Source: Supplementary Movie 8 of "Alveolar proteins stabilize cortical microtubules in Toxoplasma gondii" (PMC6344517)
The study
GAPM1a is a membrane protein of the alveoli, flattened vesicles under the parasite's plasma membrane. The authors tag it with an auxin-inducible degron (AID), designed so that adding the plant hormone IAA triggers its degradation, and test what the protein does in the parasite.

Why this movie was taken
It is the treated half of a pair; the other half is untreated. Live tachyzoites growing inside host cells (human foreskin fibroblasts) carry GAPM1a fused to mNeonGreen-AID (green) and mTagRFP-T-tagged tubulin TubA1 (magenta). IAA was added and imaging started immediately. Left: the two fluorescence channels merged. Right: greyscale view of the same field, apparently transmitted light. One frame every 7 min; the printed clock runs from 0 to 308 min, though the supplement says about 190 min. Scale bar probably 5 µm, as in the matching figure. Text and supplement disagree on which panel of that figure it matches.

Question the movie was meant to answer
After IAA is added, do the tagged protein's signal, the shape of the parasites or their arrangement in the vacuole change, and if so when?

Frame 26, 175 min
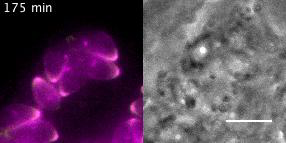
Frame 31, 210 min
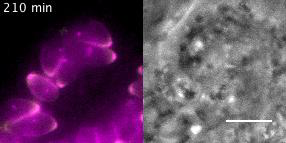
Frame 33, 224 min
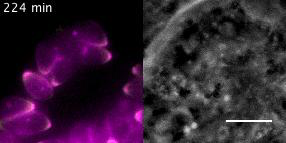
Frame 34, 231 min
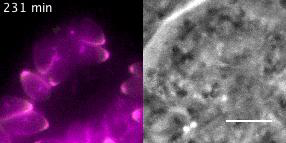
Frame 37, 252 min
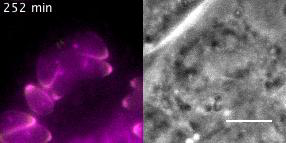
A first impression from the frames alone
Parasites in one vacuole stay long and tapered hours after the others have rounded. Seen: from 161 min two parasites of another vacuole are in view. They look clearly tapered, and the better-exposed one spans roughly 6 µm or more between its bright apical tip and the faint GAPM1a trace at its base. At the same times the lone neighbour is about 4 µm long and the rosette sisters are short and broad. The outlines carry a weak GAPM1a signal. The notes treat rounding as general and never compare this vacuole. Inference: shape loss may vary between vacuoles because of residual GAPM1a, cell-cycle stage, vacuole packing or host-cell tension. These parasites were out of view at IAA addition, so their starting length is unknown, and overlap or field cropping could exaggerate the length.

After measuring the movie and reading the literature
One parasite looks long; its vacuole does not
Hours after the shape-supporting protein GAPM1a was removed, one of the two Toxoplasma parasites at the edge of the picture still measures about 5.5 µm, but its partner is as short as treated cells elsewhere, and the paper already plots an uneven response.

Toxoplasma tachyzoites owe their long, tapered outline to a cortex of alveolar membrane, a filament network and microtubules. When GAPM1a is degraded, the cells shorten. The first reader proposed that two parasites in one vacuole escaped this for hours.

The tests that would establish an escape cannot be run. The pair's starting length is cropped out of view, there is no z-stack, and the only other treated movie is too crowded to measure. The test that could be run, using the same end points on every cell, went against the contrast with the rosette. From apical tip to the GAPM1a mark at the base, the long parasite averages 49.5 px and one rosette sister 48.4 px in the same six frames.

What is seen is one long parasite out of two. The lower one measures 5.3-5.7 µm and is about 2.1-2.3 times as long as wide. Its partner is 3.8-4.3 µm, the size of a shortened cell. The lone neighbour shrank from 5.0 to 3.4 µm. So the vacuole as a whole did not stay long. By tubulin outline, the rosette sister ends sooner, at about 4.6-4.9 µm, so a modest real difference may remain. The pair also did not first appear at 161 min; parts of it are visible from about 28 to 77 min.

Leftover GAPM1a does not look like the cause. Mid-body green in the long cell is 1.3-4.2 grey levels, against 10.5-16.2 in the shortened lone cell, and its short partner has more than it does. The long cell does keep a bright basal patch and sits slightly above the rosette. With one long cell and display-scaled video, this is evidence, not proof. Starting size, cell-cycle stage, tilt and overlap remain untested.

The paper makes such a cell unsurprising, although its length is in the upper tail of the treated values. It reports a mean shortening of about 15%, overlapping length distributions at 2 and 4 h, and normal and abnormal vacuoles and microtubule arrays side by side at 4 h. A referee remarked that the untreated spread is comparable to the effect. A later study of another cortex protein calls the GAPM1a effect on shape surprisingly minor.

Verdict: one long cell in projection is real; a resistant vacuole is not supported, and residual protein is disfavoured as its cause. What remains new is one unequal pair. Per-cell tracking in z-stacks from before treatment would show whether such cells truly diverge.

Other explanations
1. Residual GAPM1a keeps the long cell long (about 4%). Against: mid-body green in frames 26-31 is 1.3-4.2 grey levels in the long cell, 10.5-16.2 in the shortened lone cell, 0.4-2.2 in one rosette sister. The short upper partner also has more (9.5) than the long cell (3.6) in frame 28. For: a basal patch (56.9) persists, and the long cell is slightly above the rosette. Not background-calibrated; tubulin bleed-through not excluded. 1 long cell cannot test a correlation.
2. Overlap, tilt or two cells in projection is the main cause (about 20%, overlapping with the best explanation). For: no z-stack, out-of-focus vacuole nearby, upper cell overlies. Against: one tip, one basal mark, 48-52 px in 5 hand-measured frames spread over 133 min.
3. It started longer and shortened by the same fraction: cannot be run, early view cropped. A start of 6.2-6.7 µm would be plausible beside sisters at 6.2-6.3 µm.
4. Cell-cycle stage: cannot be run, no marker and no buds resolved. The paper's length plot used non-dividing cells.
5. Vacuole packing or host tension: 1 long and 1 short cell, apparently in the same vacuole, argues against a whole-vacuole cause; effects on single cells untested.

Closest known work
Nearest: PMC6344517 (source, opened): same cells and treatment; mean shortening, overlapping distributions, partial penetrance at 4 h. Differs: no per-vacuole or sister comparison. Left as new: only that 1 pair contains a long and a short cell late in treatment.
PMC11421793 (opened at passages): IMC6 knockout gives almost fully rounded parasites; calls the GAPM1a effect on shape 'surprisingly minor'. Different protein, permanent knockout.
PMC7228768 (opened at passages): AC9/AC10 depletion disorganises the same microtubules; no vacuole comparison in passages read.
PMC12421850 (opened at passages): daughter scaffold assembly; nothing matching.
PMC8144581 (abstract opening only): microtubule inner proteins; no shape-variability claim seen.

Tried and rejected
Automatic tracking beyond frame 33: the base leaves the field and the pair's track stops, so frames 40 and 45 rest on hand-placed ends only. The rosette tip-to-base-mark over all 33 frames (mean 46.6, SD 2.5, range 39.8-51.5 px) is automatic and its faint late mark was not checked in every frame. Automatic outlines for the late rosette and pair: cells overlap. Early length of the pair: cropped. Second neighbouring vacuole at lower right, frames 15-22: base at or beyond the edge, not used. Late Movie 10: too crowded. Apparent re-lengthening of a rosette sister after frame 12 (42 to about 42-50 px, depending on end point): not claimed.

